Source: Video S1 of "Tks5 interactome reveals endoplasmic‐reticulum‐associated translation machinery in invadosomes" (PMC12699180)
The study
The authors study invadosomes, dynamic actin-based structures with which cells interact with and degrade extracellular matrix. They compare several forms (rosettes, dots, linear) in two cell lines and ask which molecular components these share and what those components do.

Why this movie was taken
It follows the endoplasmic reticulum (ER) and actin together in living cells. The cells are NIH-3T3-Src, mouse fibroblasts expressing constitutively active Src, which form invadosomes as rosettes; rosettes were chosen because they are the largest form and easiest to image. Lifeact-mRuby (red) reports F-actin; KDEL-GFP (white) reports the ER. Single merged panel; no drug treatment is mentioned for this movie. Cells were on glass-bottom dishes at 37 °C, imaged by spinning-disk microscopy. The methods give one image every 2 min for 4 h, but the file has 241 frames, so the interval here is uncertain. No clock or scale bar is visible in the frames supplied.

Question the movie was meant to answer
How is the ER distributed relative to the actin structures over time, and does either change as the other does?

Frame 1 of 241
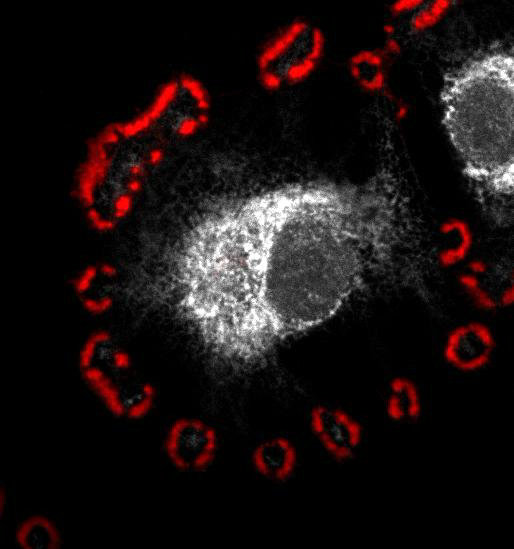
In these fibroblasts, constitutively active Src drives F-actin into invadosome rosettes on the ventral membrane. In other work, rosettes are built by Arp2/3-dependent branched actin with scaffolds such as Tks5 and cortactin, turn over continuously, often expand as actin assembles outward and disassembles inward, and concentrate proteases that cut matrix. The ER is one continuous membrane system, from the nuclear envelope to peripheral tubules that extend largely along microtubules. It makes secretory and membrane proteins and stores calcium, so ER near a rosette could supply or regulate it. The movie asks whether the two reorganise together.

The central cell already has mature invadosomes: Lifeact marks closed rings, open crescents and one long, scalloped rosette, perhaps several fused, all around its periphery. KDEL-GFP shows ER packed around the nucleus, mostly to one side, and thinning into a fine network outward. Yet ER signal reappears inside many rosettes, enclosed by actin, while the cytoplasm just outside them is often nearly empty in this focal plane. The ER therefore reaches rosette cores, probably through thin or out-of-plane tubules. One frame cannot tell whether ER enters formed rings, is trapped as they assemble, or helps organise them.

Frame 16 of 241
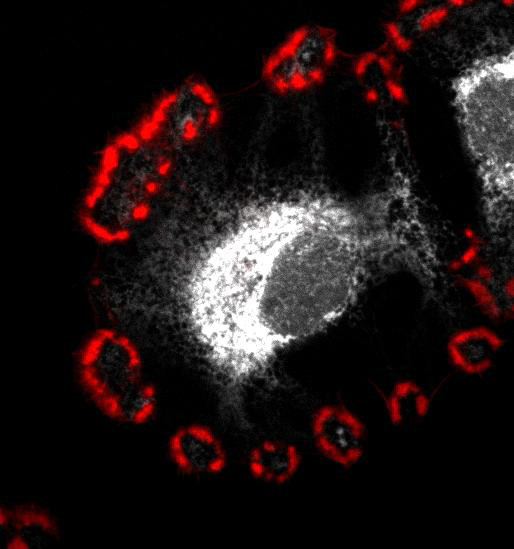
Rosettes are turning over individually: neighbours merge and parts of them dissolve while much of the peripheral array stays in place. The small open ring below the long rosette joins the rosette beneath it into one elongated chain of actin, then its own half breaks into dots and is lost, leaving a faint punctum and thin fibres. The lower half survives as a broader, nearly closed ring. Such merging makes fusion a plausible origin for the long rosette. On the side facing the neighbouring cell, a crescent fragments into patches. Probably local actin assembly outpaces disassembly in one arc and falls behind in another.

ER remains within the persisting rosettes, including the broadened one, and a fine network approaches the long rosette's broken inner edge, a likely entry route. Where the small ring dissolved, little ER marks its former core, hinting that core ER may not outlast the actin. The brighter ER in both cells could reflect focus or display scaling, so it need not mean more ER.

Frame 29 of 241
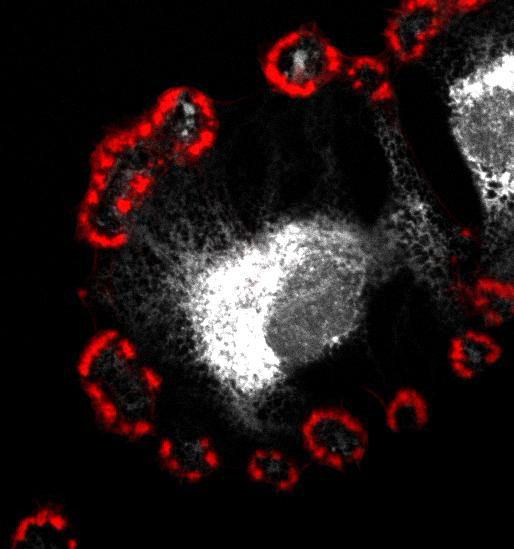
The rosettes keep remodelling their actin, and core ER reorganises with them rather than staying fixed. The clearest case is the top rosette: its open outer side closes into a full ring, and the mesh inside condenses into one bright central patch whose peak ER signal roughly doubles. ER display brightness also rises across the cell, but the gathering into a patch is real rearrangement. The long rosette narrows at a waist, its upper end rounds into a nearly closed ring, and its core ER likewise gathers into bright patches, while actin dots on the inner edge of the other end repeatedly vanish and re-form. The lower-left rosette broadens with fine ER across its interior. It briefly links to its neighbour through diffuse actin, then separates, so contact does not always end in lasting fusion.

In the adjacent cell, separate arcs join into a ring enclosing ER, showing that actin can close around an ER-containing area. ER streaks from the perinuclear mass toward the long rosette also look more radially aligned, probably along microtubules, which could feed its core. The coupling is uneven: one small horseshoe-shaped rosette persists with almost no visible core ER, so abundant ER may not be required to maintain actin, although ER out of focus could be missed.

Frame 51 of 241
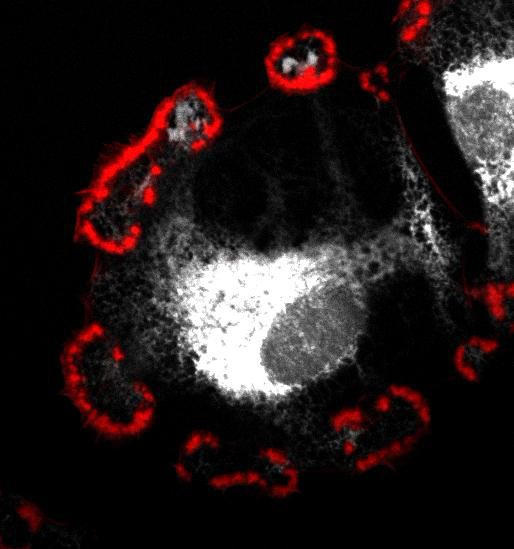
Rosettes are exchanging partners, and core ER follows their changing outlines. The long rosette pinches at its waist into two separate rings for about two frames, each keeping ER inside, then rejoins; the lower ring stays gapped toward the nucleus throughout. Its outer edge becomes a continuous actin band while the nucleus-facing side stays gapped, so assembly is probably favoured outward. Below the nucleus, a small rosette first joins its larger neighbour, then swaps partners: it links to the small rosette on its other side, while the larger one opens into the horseshoe. The formerly ER-poor horseshoe now borders a shared core with fine ER, brightest at the open end.

The lower-left rosette also opens toward the nucleus, where faint ER runs through the gap, supporting a route that could supply cores. Yet the closed top ring keeps bright ER that coalesces into larger patches, so an in-plane opening is not needed to retain it. The radial ER streaks toward the long rosette have faded into a diffuse network, which weakens the idea of a stable feeding track there, but a faint ER column still runs from the perinuclear mass toward the top ring.

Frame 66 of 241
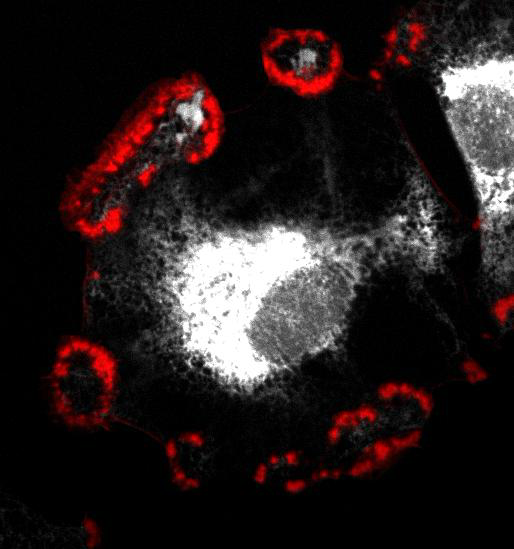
Rosettes are resizing by adding actin in one arc while losing it in another, and core ER adjusts with them. The lower-left horseshoe first closes on its nucleus-facing side, then loses its lower lobe, shrinks to a compact ring and re-expands. That ring's strongest Lifeact now often faces the nucleus, so the outward bias I suggested does not hold for all rosettes. Its core keeps only sparse ER, so closing around an ER-containing area did not trap much of it in this plane.

The long rosette's outer band breaks into dots, then thickens with a diffuse outer fringe, as dots temporarily fill its inner side. ER still runs along its core, and the patches at its upper end merge into a larger mass. The top ring's two ER patches also become one while its actin stays closed, so core ER can reorganise without the ring opening, perhaps by membrane fusion or crowding. Toward the neighbouring cell, a small crescent collapses into an actin patch and its core ER disappears, though an ER strand still approaches it.

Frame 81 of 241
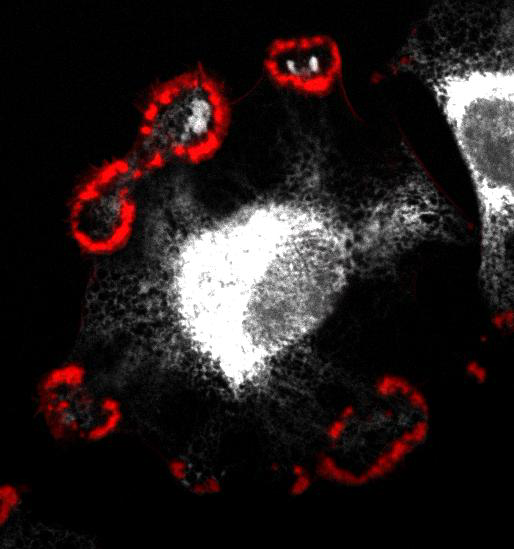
The rosettes' actin is breaking up and re-forming locally, while core ER is reshaped without strictly matching actin gain or loss. Midway along the long rosette, the outer band disperses into many dots, which then clear as the waist narrows, leaving two rounded lobes joined by a thin neck. This repeats the earlier pinching, so the middle is probably a recurrent weak point of actin assembly. The upper lobe keeps the bright ER mass and the lower only fine ER, suggesting that ER is partitioned unevenly.

The top ring's single ER patch separates again into two compact ones inside closed actin, so their earlier coalescence was reversible, weakening the case for stable membrane fusion. Below the nucleus, the small horseshoe decays to two actin patches yet ER persists between them, so core ER can outlast much of the ring, contrary to my frame 16 hint. Its small neighbour briefly closes, then collapses. The lower-right rosette widens with fine ER throughout. Finer peripheral ER now reaches toward the lower rosettes, though focus may contribute.

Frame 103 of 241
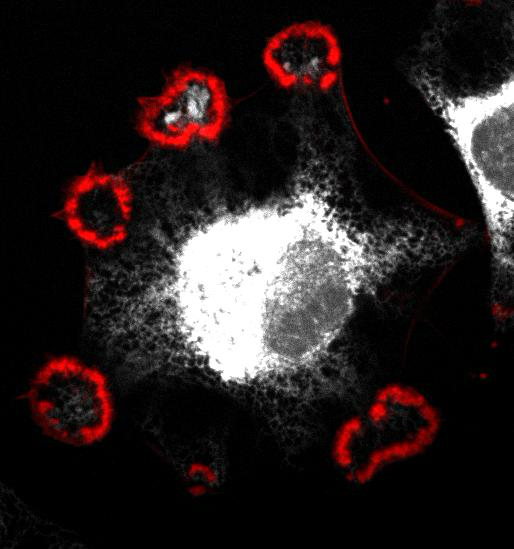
The long rosette finally divides: its actin neck breaks within a frame or two, and its lobes stay apart as two rosettes that remodel independently. In Src-transformed NIH3T3 cells, concave rosettes are known to divide in this way, possibly through polarised myosin II contraction (PMC5765046); no myosin marker tests that here. The upper daughter curls and opens toward the nucleus, and a bright ER rod extends through the gap before the ring closes behind it; inside, the compact ER mass spreads into strands and patches.

The lower daughter also starts with ER, pressed against its thick nucleus-facing wall. That wall breaks, and ER fills the opening; then the ring shrinks and seals, and almost no ER is left in its core. It re-expands as a robust, nearly ER-free ring. The same change in actin therefore keeps ER in one daughter and excludes it, at least from this plane, in the other.

Elsewhere, the lower-left horseshoe closes around fine ER and stays closed. The top ring rounds up as its bright ER patches shrink and a fine network becomes visible. The lower-right rosette reopens toward the nucleus and narrows, yet its core ER fades, so an opening does not ensure ER supply. A thin Lifeact cable now marks the concave edge between the top ring and the cell's pointed extension, probably a contractile bundle held between adhesions.

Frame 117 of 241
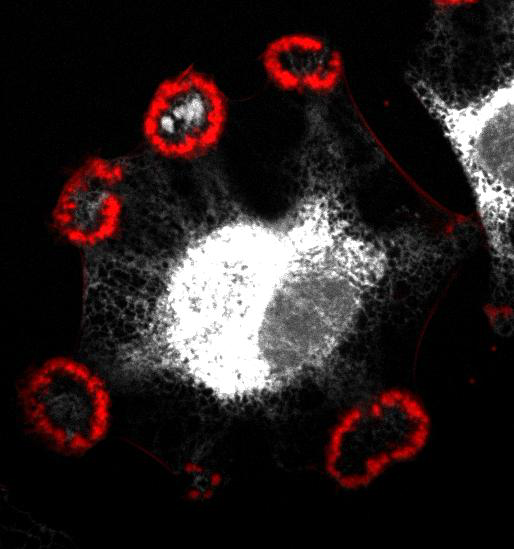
The lower daughter of the divided rosette regains core ER after its actin ring breaks. Its closed, ER-poor ring loses actin in several arcs, and a strong arc re-forms on the nucleus-facing side. Only then does ER clearly build up, first just inside that arc and then as a mesh across the core, with a gap left toward the nucleus; core ER signal rises about threefold. This order suggests that local actin loss can admit ER, although tubules could also have moved into focus. ER lost when the ring sealed can therefore return, so a core's ER content is not fixed by how the rosette arose.

The upper daughter gaps briefly toward the nucleus, then rounds into a continuous ring while its bright ER stays in compact clumps. Below the nucleus, the small rosette's two patches become a circle of dots around ER, so remnant ER persists at a site where actin partly reassembles. Peripheral ER beside the lower daughter opens into larger polygonal meshes, probably through tubule rearrangement or thinning cytoplasm, while the nucleus and surrounding ER shift.

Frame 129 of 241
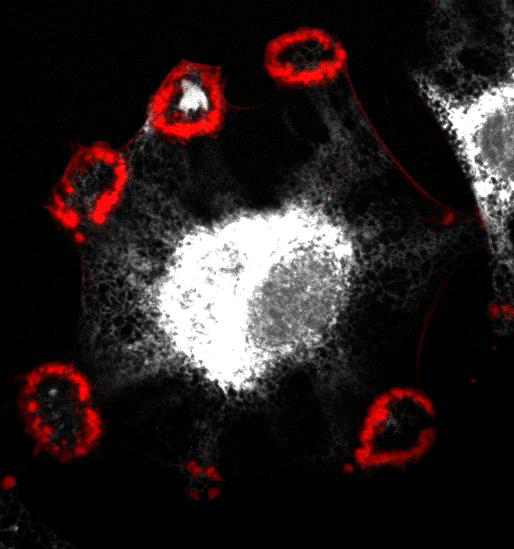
The lower-right rosette turns over by pinching and then losing one half. Its flanks draw together until the kidney-shaped ring becomes an hourglass. The outer lobe then dissolves to a few Lifeact dots, while the other rounds into a broad ring with gaps and sparse ER. Unlike the long rosette, whose two lobes both survived, only one lobe here probably kept enough actin assembly to rebuild a ring.

The upper daughter opens toward the nucleus and re-closes, while its bright ER clumps draw into one compact mass, so this core ER stays put through an opening. Beside it, ER accumulates along the thin actin-lined edge joining the two daughters and reaches the ring's flank. This is a possible supply route, though no crossing is resolved.

The lower daughter seals its nucleus-facing gap, then opens at its lower end as its core ER dims, so opening alone does not determine ER content. The nucleus and perinuclear ER shift toward the upper rosettes while the neighbouring cell hardly moves, indicating cell rearrangement rather than stage drift.

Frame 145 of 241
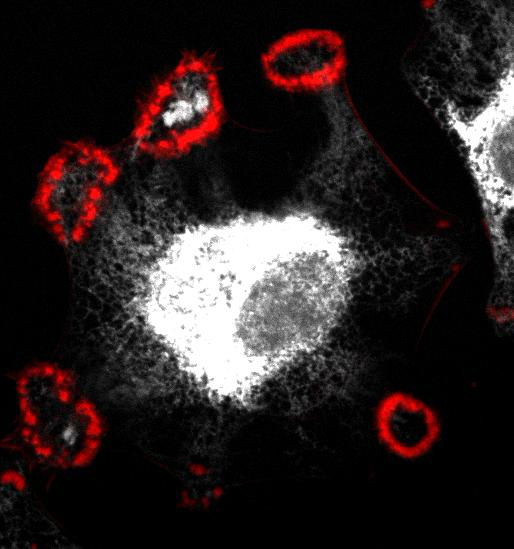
The lower daughter gives the clearest view yet of core and cytoplasmic ER meeting through a broken ring. Its actin first closes and widens around fine ER, with a thick nucleus-facing arc. That arc then breaks, and peripheral ER meshwork appears continuous with the core through the gap. Actin dots soon re-form across the opening while core ER remains, so a ring can re-close around ER, whereas this same rosette lost its visible ER when it sealed earlier.

The lower-right rosette contracts, leaves a Lifeact dot behind, and seals into a smooth, compact ring; its core shrinks to about half, and only a trace of ER remains, mostly against the nucleus-facing wall. Robust actin again does not need abundant ER in this plane. The lower-left rosette opens toward the nucleus, then narrows at a waist, while its faint core ER gathers into a brighter patch in the lower lobe.

The upper daughter elongates toward its sister, grows short outward actin spikes, and its ER mass splits into clumps. ER along the connecting edge reaches its tip, strengthening that possible supply route. The ER column that runs toward the closed top ring also brightens and now meets the ring's nucleus-facing wall.

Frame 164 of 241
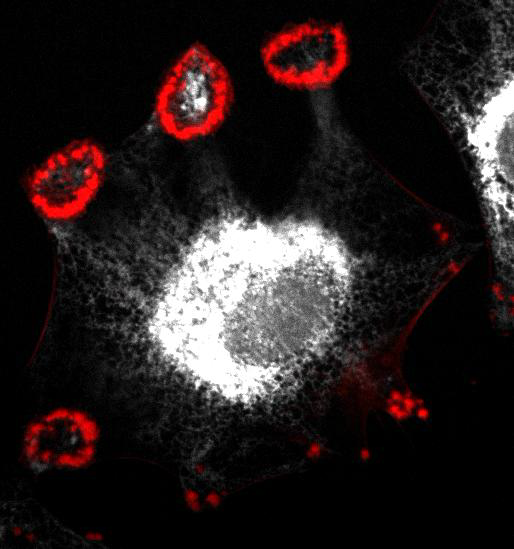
The ER-poor lower-right rosette disintegrates, so it was not as robust as it looked: its smooth ring contracts steadily until its core fills with actin, then quickly breaks into a cluster of Lifeact dots. Low core ER may have limited its lifetime, but one case cannot show cause, and the lower daughter survived a similar phase. Diffuse Lifeact appears in the adjacent cytoplasm shortly before the ring breaks and then spreads, and the nearby edge cable strengthens, perhaps as the cell redeploys actin or its edge pulls in.

The closed top ring does the opposite and regains ER: a mesh re-forms in its core without any gap in the actin. ER signal overlies the ring's nucleus-facing wall exactly where the ER column meets it, but not the opposite wall, so ER probably passes above the actin to reach the core.

The lower-left rosette pinches, opens and loses its upper lobe, while the lobe holding the ER patch rounds into a ring. Its ER patch then dims, so retention is temporary. The lower daughter opens widely toward the nucleus, then re-closes behind a thick arc with fine ER still inside. The upper daughter briefly opens at its sister-facing end, seals and rounds; its ER gathers into one mass, then loosens into strands inside closed actin.

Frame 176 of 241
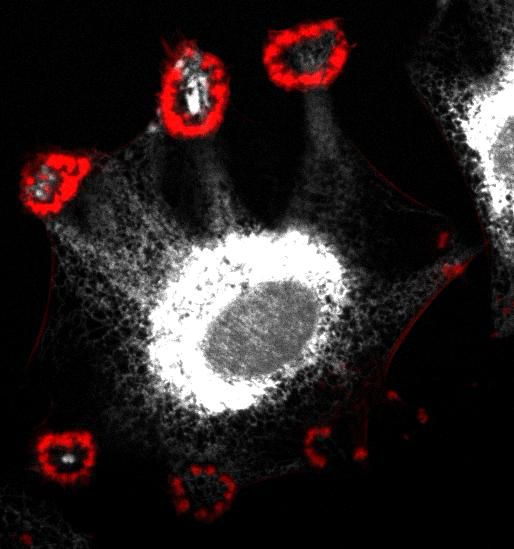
The small rosette below the nucleus rebuilds from remnants: its two Lifeact patches grow into an arc, then spread into a wide circle of dots around fine ER. ER strands were already there, so actin can reassemble around an ER-occupied site. Nearby, a lone dot grows into a crescent. Fine ER strands from the peripheral network touch the dot as it grows, but the new core holds only faint ER, so abundant core ER is not required to start assembly, whereas contact with some ER cannot be excluded. The failed lower-right rosette disperses further as the diffuse Lifeact beside it fades, making that pool probably transient.

The lower daughter thickens on its nucleus-facing side and its core shrinks; ER brightens into clumps in the remaining space. The lower-left ring also contracts while its ER regathers into one central spot, so the dimming I called temporary retention did not mean permanent loss. Both cases fit crowding of ER by actin. The upper daughter's ER draws into a rod and reaches its thinning, spiky outer tip.

ER columns toward the upper rosettes become clearer, and one still overlies the wall of the closed top ring. They support possible supply routes, although the sharper nucleus suggests focus also changed.

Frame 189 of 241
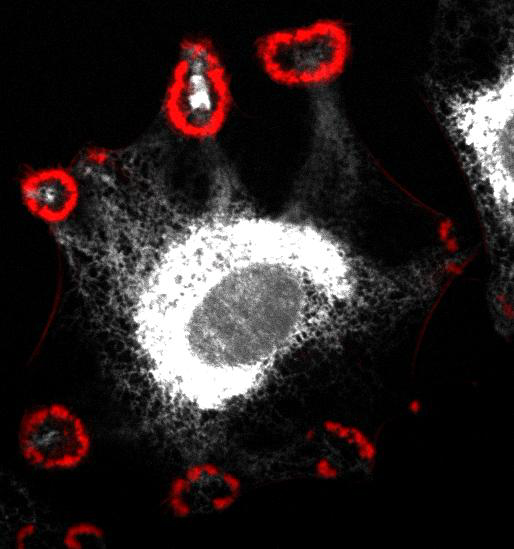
New actin forms at a spot where ER has already brightened. Along the edge between the two daughters, ER accumulates just beside the contracted lower daughter over several frames with no rosette actin there; a Lifeact patch then appears next to that ER and grows. Here ER comes first, although one site cannot show that it recruits actin.

The lower-left rosette re-expands and its core ER loosens from a compact spot into fine strands, the reverse of its earlier contraction. This supports crowding of ER by actin, although the lower daughter is less simple: it contracts, then loses its thick nucleus-facing arc and rounds into an even ring while its ER stays clustered in the centre. The upper daughter narrows, and its ER consolidates into a bright rod pointing toward the more diffuse actin at its outer tip.

Toward the lower right, the new crescent links with the neighbouring actin dot into an open, beaded ring. Its nucleus-facing side then fades as an outer arc strengthens, with only sparse ER in the core, so assembly can advance without abundant visible ER. The small rosette below the nucleus instead gathers its dots into thicker arcs around persistent fine ER. The nucleus shifts toward the upper rosettes, and perinuclear ER thins on the side it leaves.

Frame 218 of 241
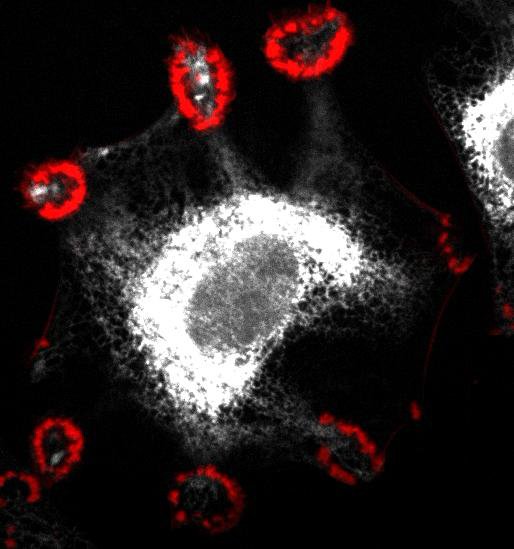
The lower daughter fuses with new actin and then sheds it, leaving ER behind. The Lifeact patch beside it on the connecting edge spreads into a small ring, and the two merge into one elongated rosette enclosing ER. The added lobe then dissolves and the original rounds up, yet a bright ER spot remains where the lobe was. At this site ER both preceded the actin and outlasted it.

Toward the lower right, the ER-poor crescent now acquires ER. A strand from the perinuclear region reaches its open side, core ER roughly doubles, and a mesh then fills the space between lengthening actin arcs. Here the actin assembled while its core ER was still sparse, the clearest case so far of ER building up in an existing rosette, and the opposite order to the connecting edge.

The upper daughter's ER rod loosens into strands and small clumps; its nucleus-facing end briefly gapes where an ER column meets it, then re-closes. The lower-left ring contracts and its ER compacts again, consistent with crowding. ER-poor cytoplasm widens on the lower-right side of the nucleus as the nucleus moves further toward the upper rosettes.

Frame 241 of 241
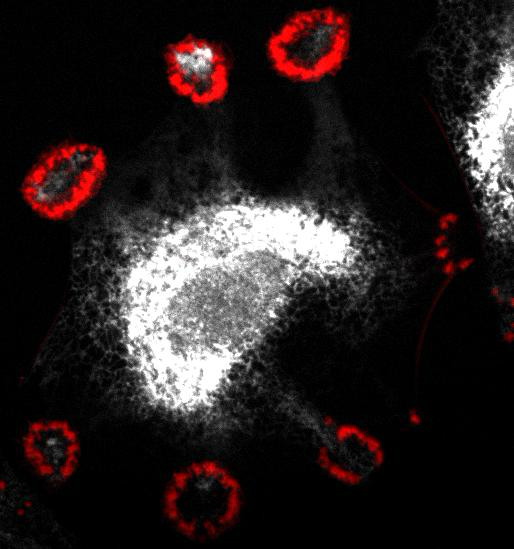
The lower daughter re-expands along the connecting edge, rebuilding actin around the site where an ER spot had outlasted its lost lobe. As the ring elongates, its clustered core ER spreads into a fine mesh. The upper daughter does the reverse: it shortens and its ER packs into a bright mass at the outer end. Both fit crowding of ER by actin.

The newer lower-right rosette extends its arcs into a nearly closed ring, while an ER strand from the perinuclear region still passes through the nucleus-facing gap, the clearest in-plane supply route in this movie. Below the nucleus, the rosette's dots join into a more continuous ring as its core ER thins, so robust actin again needs little visible ER.

ER along the edge between the daughters fades. The nucleus now moves mainly sideways, away from the neighbouring cell, so its earlier approach to the upper rosettes has stopped rather than reversed, and its blurrier outline suggests some focus change. Overall, ER recurrently occupies rosette cores and reshapes with them, but its amount does not predict actin gain or loss; causality remains untested here.

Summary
In this Src-transformed fibroblast, rosettes are peripheral actin assemblies that persist by continually rebuilding their rings, while the ER forms a changing network that recurrently occupies their cores. Times are frame numbers because the interval is uncertain: 241 frames span 4 h at 1 min or about 8 h at the stated 2 min.

At frame 1, rings and crescents surround the cell, many already enclosing ER. Over frames 16–81 they merge, pinch and open, and the long rosette repeatedly narrows at its waist. Just after frame 81 it divides, as concave rosettes are known to do in such cells (PMC5765046). The upper daughter keeps bright ER; the lower loses its ER as it seals, by frame 97, and regains it by frame 117. The top ring's bright ER fades by about frame 120, and a mesh returns by frame 164, largely inside closed actin. The lower-right rosette contracts to a small ring with a trace of ER by frame 145 and disintegrates by frame 164. New actin nearby grows into a crescent by frame 176, gains abundant ER by about frame 200 and is nearly a closed ring at frame 241. Fewer, mostly ring-shaped rosettes remain, and the perinuclear ER and nucleus have been repositioned.

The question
The movie answers this partly. It clearly shows ER dense around the nucleus and also within rosette cores, often separated from it by ER-poor cytoplasm in this plane (frames 1, 66, 117, 176, 241). Both structures change, and ER often compacts or spreads as rings contract or widen (frames 176–241). The order varies: ER builds up after actin breaks (117) or in a rosette already assembled (about 200), brightens before new actin appears (180–189), and can outlast local actin (81, 218), while actin can persist with little visible ER (103). Sealing can exclude ER (97) or leave it inside (145). The coupling is therefore spatially close but not obligatory or in a fixed order. One focal plane, focus changes and bright ER display limit judgements of ER amount, and no perturbation tests causality.

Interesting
1. One rosette lineage keeps a bright ER mass that changes between clumps, rod and strands (frames 66–241), while similar patches in the top ring fade and other rosettes mostly hold fine mesh. It could be stacked sheets, crowded tubules or a thicker core. The persistence is clear; the structure is uncertain. Correlative electron microscopy, or a volume marker with ER-sheet and tubule markers, would distinguish these.

2. ER columns run from the perinuclear mass toward even closed rings, and ER signal overlies the top ring's nucleus-facing wall where its column meets it (frames 151–176); a strand enters an open ring (241). They may follow microtubules and pass above the actin. I am fairly confident of the overlap, but one plane cannot prove the route. Fast three-dimensional imaging with a microtubule label, then acute nocodazole, would test it.

3. Thin Lifeact cables line concave edges between several rosettes and pointed extensions (frames 66–241), so rosette sites may help anchor a contractile periphery. The geometry is clear; the mechanics are a guess. Myosin II and paxillin imaging, laser cutting of cables and traction microscopy would test this.

